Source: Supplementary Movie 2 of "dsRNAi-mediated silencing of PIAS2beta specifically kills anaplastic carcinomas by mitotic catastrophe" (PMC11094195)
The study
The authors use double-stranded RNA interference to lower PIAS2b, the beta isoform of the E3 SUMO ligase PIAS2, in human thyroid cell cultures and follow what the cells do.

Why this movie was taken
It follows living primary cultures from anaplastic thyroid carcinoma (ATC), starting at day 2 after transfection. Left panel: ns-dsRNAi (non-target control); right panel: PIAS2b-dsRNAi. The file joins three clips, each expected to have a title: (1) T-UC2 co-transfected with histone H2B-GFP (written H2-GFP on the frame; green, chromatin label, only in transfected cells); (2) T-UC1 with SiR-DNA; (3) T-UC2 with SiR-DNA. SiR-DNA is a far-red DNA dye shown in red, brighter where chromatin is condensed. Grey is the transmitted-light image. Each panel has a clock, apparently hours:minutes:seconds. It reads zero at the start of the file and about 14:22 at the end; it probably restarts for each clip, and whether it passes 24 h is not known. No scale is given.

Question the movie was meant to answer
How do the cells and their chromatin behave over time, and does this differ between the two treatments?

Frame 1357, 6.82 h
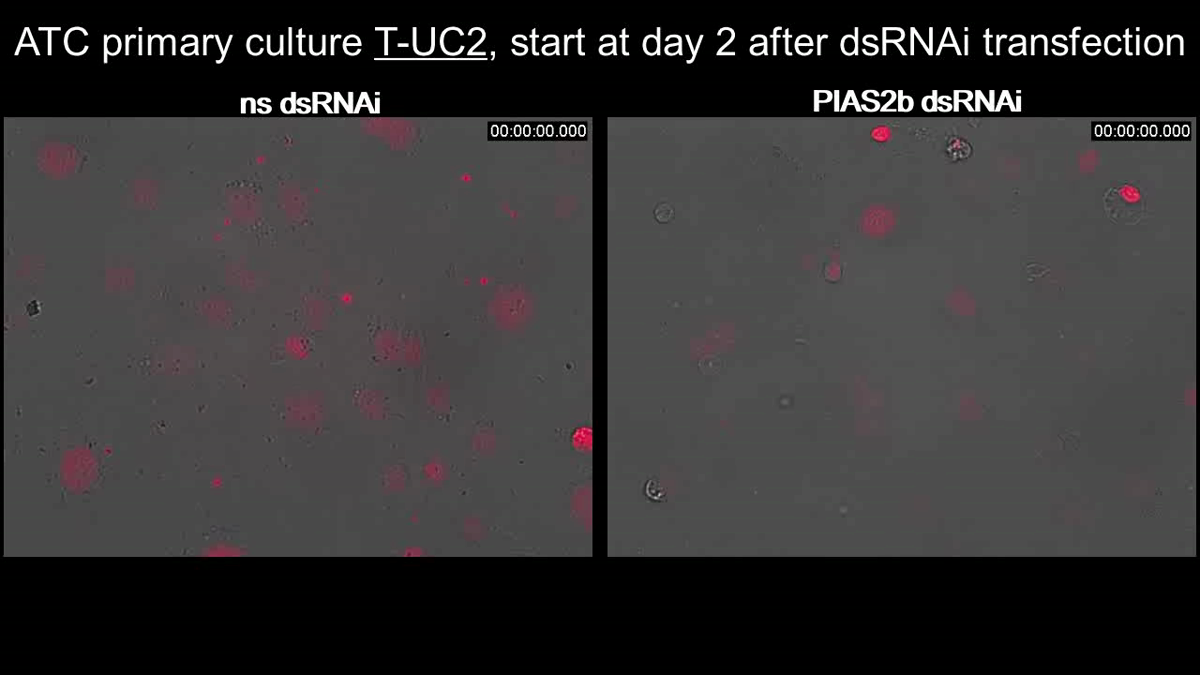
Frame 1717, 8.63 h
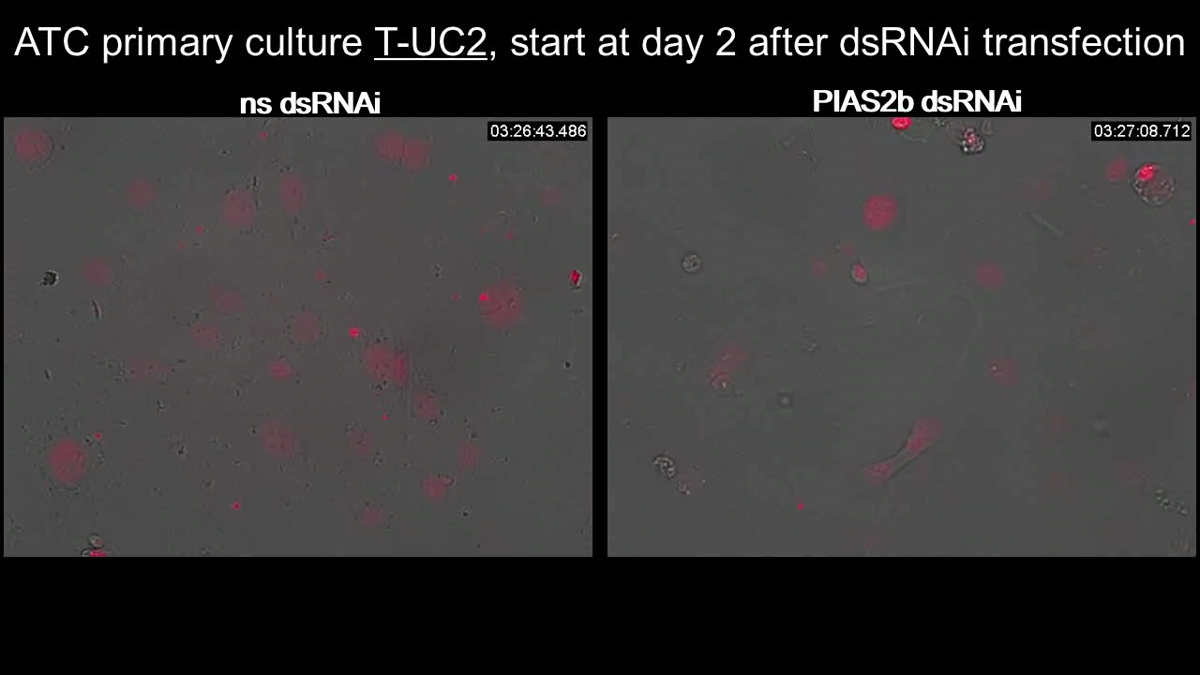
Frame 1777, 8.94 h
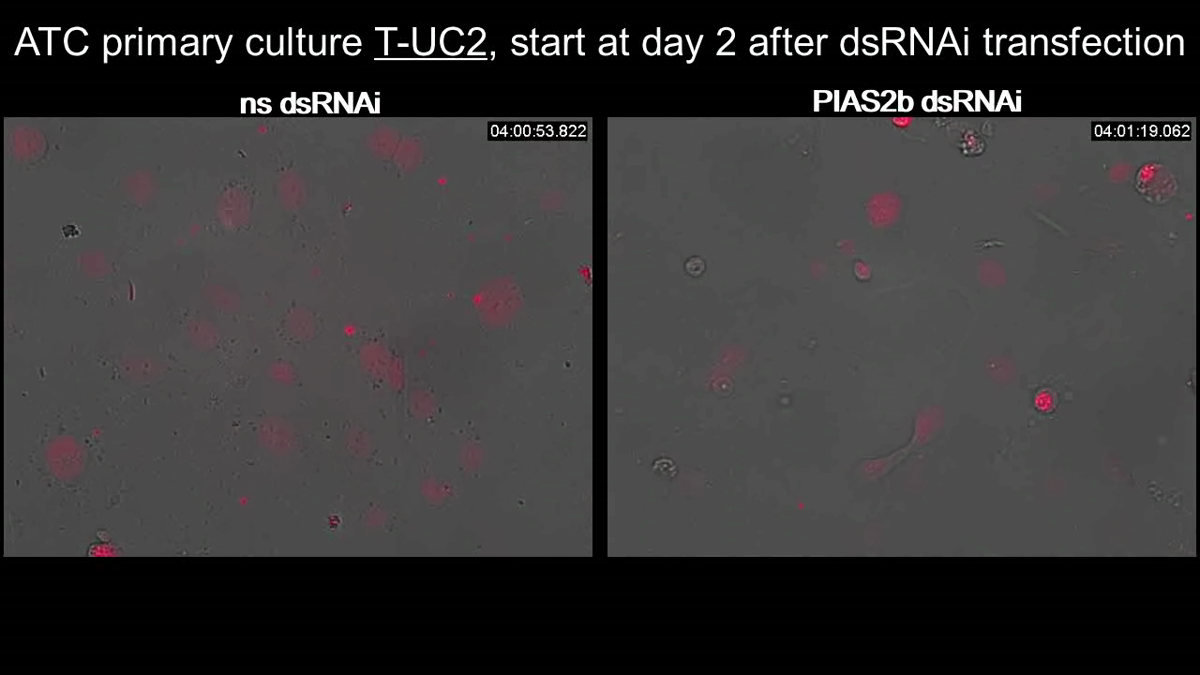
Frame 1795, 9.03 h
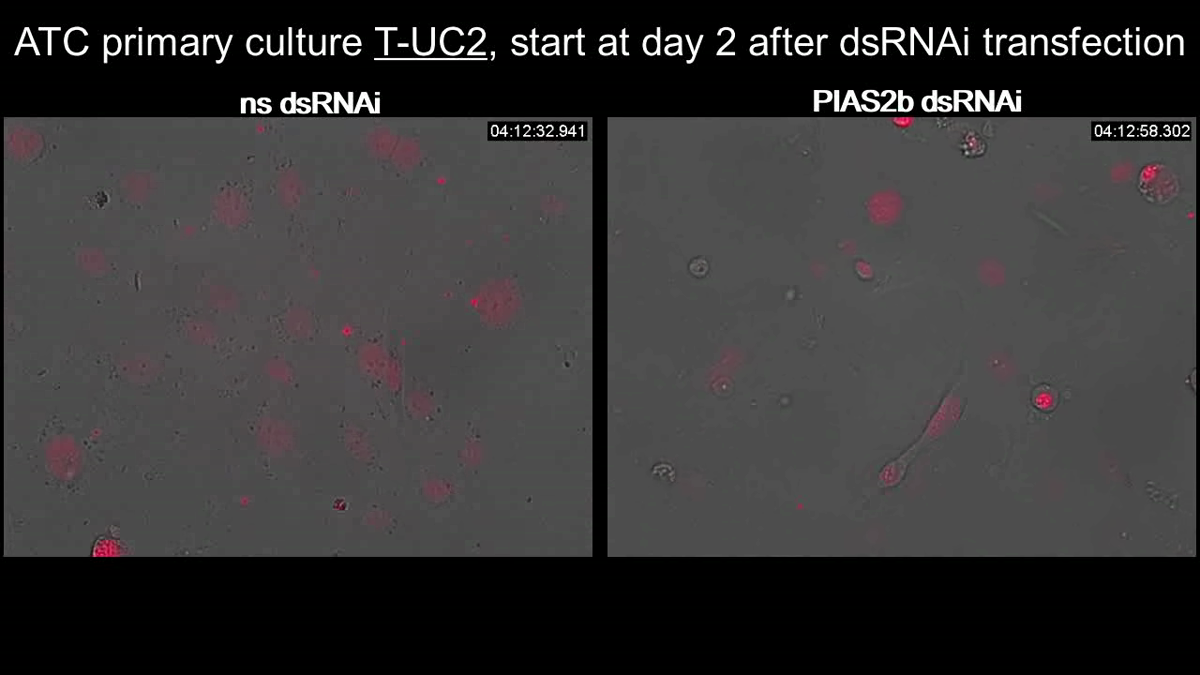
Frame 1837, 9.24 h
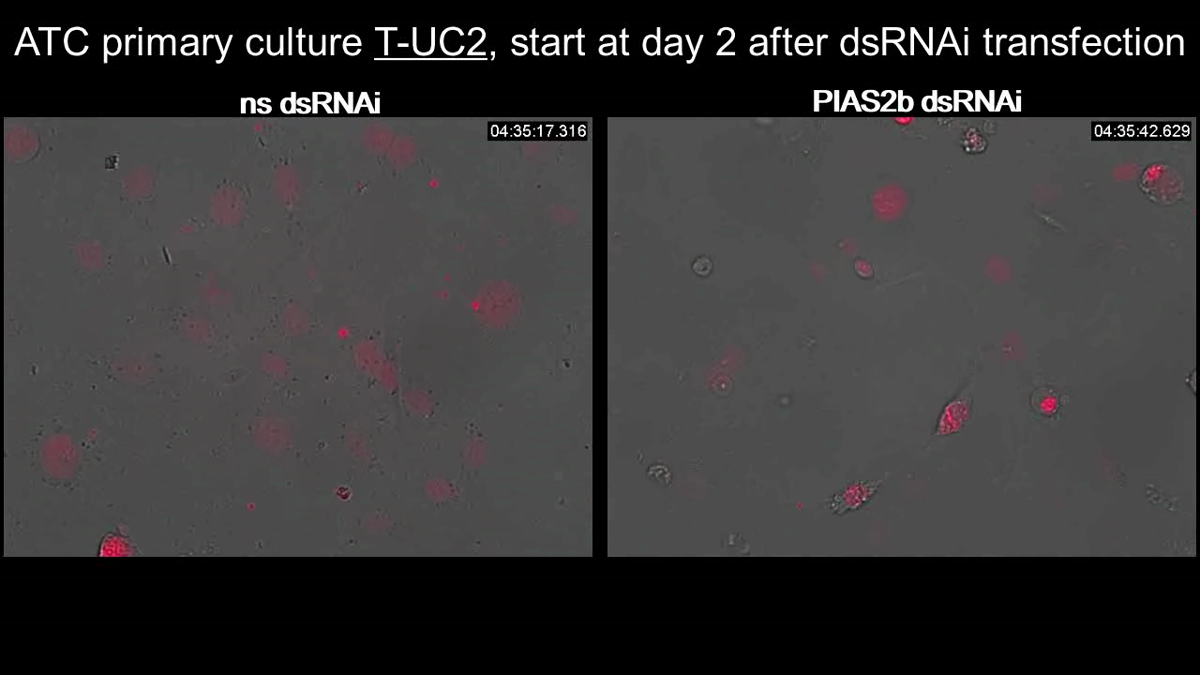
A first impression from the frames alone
A cell with two nuclei seems to pull itself in two without mitosis, then both halves round up almost together. Seen: two faint, adjoining nuclei lie in what looks like one thin cell. The cell contracts, stretches, forms a waist and becomes two bodies joined by a beaded strand that is lost by about 4 h 36 min, with no condensed chromosomes or anaphase. Both halves contract and their chromatin coarsens between about 4 h 24 and 4 h 47 min. Inference: this resembles traction-driven cytofission of a binucleate cell, or late abscission of bridged daughters, followed by a fate decision made while the cytoplasm was shared. Known: nuclei in a common cytoplasm usually share cell-cycle and death signals. The event raises two questions: how the cell split, and whether splitting or loss of the strand triggers the rounding.

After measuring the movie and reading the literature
Two joined nuclei part; both halves collapse
In one pair of joined nuclei in PIAS2b-silenced thyroid cancer cells, the bridge between them stretched and vanished without a visible mitosis, and both halves, already brightening while joined, rounded up within about 17 minutes of each other or less and stayed rounded for over nine hours.

First, what could not be tested: there is no membrane label, no record before time zero, no viability dye and no count of bridged pairs per treatment. This is one event, so it says nothing about how often it happens or whether PIAS2b loss causes it.

The event itself is in the pixels. In the PIAS2b half of the T-UC2 clip, two faint adjoining nuclei become one slim, in-focus outline at 0:40-0:46. From 2 h 53 they are resolved as two and drawn apart, with small reversals, from 40 to 104 px by 4 h 30 as the material between them thins to a beaded strand. Between 4:30 and 4:36 the strand falls to background and the lower nucleus moves 25 px outward in a still field, then comes back. Rupture under tension fits, but that nucleus was already moving outward and its return is unexplained. No plate or anaphase is seen, whereas the control panel of the same clip shows two mitoses, one bipolar and one tripolar.

Both halves brighten and round up close together. Half-rise falls in one interval, 4:41-4:47, in both. Two other measures put them two or three images apart, so the honest spread is 0-17 min. Among 55 onset pairs in the panel this is the only one within two images, but a looser threshold produces an unrelated coincidence, CAL-62 gives 26 of 780, and I chose the pair after seeing it. Coincidence is not excluded.

The order is clearer: both nuclei were brightening, and the lower half was contracting, at 4:30 with the strand still present. Complete loss of the strand did not start the change. A stable neighbour rules out gain. Both halves remain rounded, with an intact nuclear outline and a blister, to the end. I infer death, but prophase arrest, the paper's usual class, stays possible; the apparent nuclear swelling is partly a threshold effect.

My best reading is a binucleate cell or unfinished sister pair stretched apart and collapsing; two apposed cells are the main rival. Movie 1 gave no match in a sampled search and Movie 3 cannot test it.

The paper mentions two-nucleus cells and aborted mitoses. Its two figures of this experiment, Fig. 4 and Supp. Fig. 4, do not show the event as far as I could match. Cytofission of bridged daughters is known, as is correlated sister death. What remains is a single case joining the two. A membrane label, a photoactivatable cytoplasmic protein, a death dye and a count in both treatments would decide it.

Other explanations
1. Two separate, apposed cells parting: about 0.3. For: no membrane label, blurred start. Against: one smooth outline for about 2 h and a stretched bridge. 2. Ordinary late abscission of a mitosis before time zero: about 0.1. 3. Final state is prophase arrest rather than death, as the paper would class it: about 0.3. For: rounding and coarse bright chromatin. Against: intact outline, blisters and 9.5 h of stasis. 4. Focus: explains part of the sharpening at 4:07-4:24, not the later two- to three-fold rise beside an unchanged neighbour. 5. Coincidence of the collapse: not excluded. In T-UC2, 0 of 55 onset pairs fell within 1 image and 1 of 55 within 2, namely this pair; a looser threshold gave an unrelated coincident pair. In CAL-62, 15 of 780 pairs fell within 1 image and 26 of 780 within 2. The pair was also chosen after seeing it. 6. Dye effect: SiR-Hoechst can itself cause G2 arrest and DNA damage.

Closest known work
Nearest: PMC6702736 (opened, passages). Bridged daughters of detached fibroblasts are later divided by tension without a midbody ('cytofission'). Same: two nuclei, a persistent bridge, parted by tension. Differs: fibroblasts kept in suspension first, separation after re-adhesion. What is left as new is only the near-joint collapse of both halves in an ATC culture, n = 1. PMC6303304 (opened, passages): time-to-death of sister cells strongly correlated under treatment; differs in leukaemia cells and no bridge. PMC7390632 (opened, passages): blocked KIF4A SUMOylation delays abscission (median 168 v 114 min); differs in that no PIAS2b result was seen. PMC5962532 (opened, passages): SiR-Hoechst causes G2 arrest, a caveat. PMC11394378, PMC9368617 (not opened, abstracts only): amitotic division of polyploid cancer cells, with surviving progeny.

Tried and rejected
Rejected: splice or repeated frames as cause; gain change; stage jump at bridge loss; complete loss of the strand as the start of the brightening. Tried without a match: paired onsets in CAL-62, sampled. Withdrawn from my first draft: nuclear swelling as an established fact, and 'the same six-minute interval' as the only timing. A check returned no output and was replaced by a check.

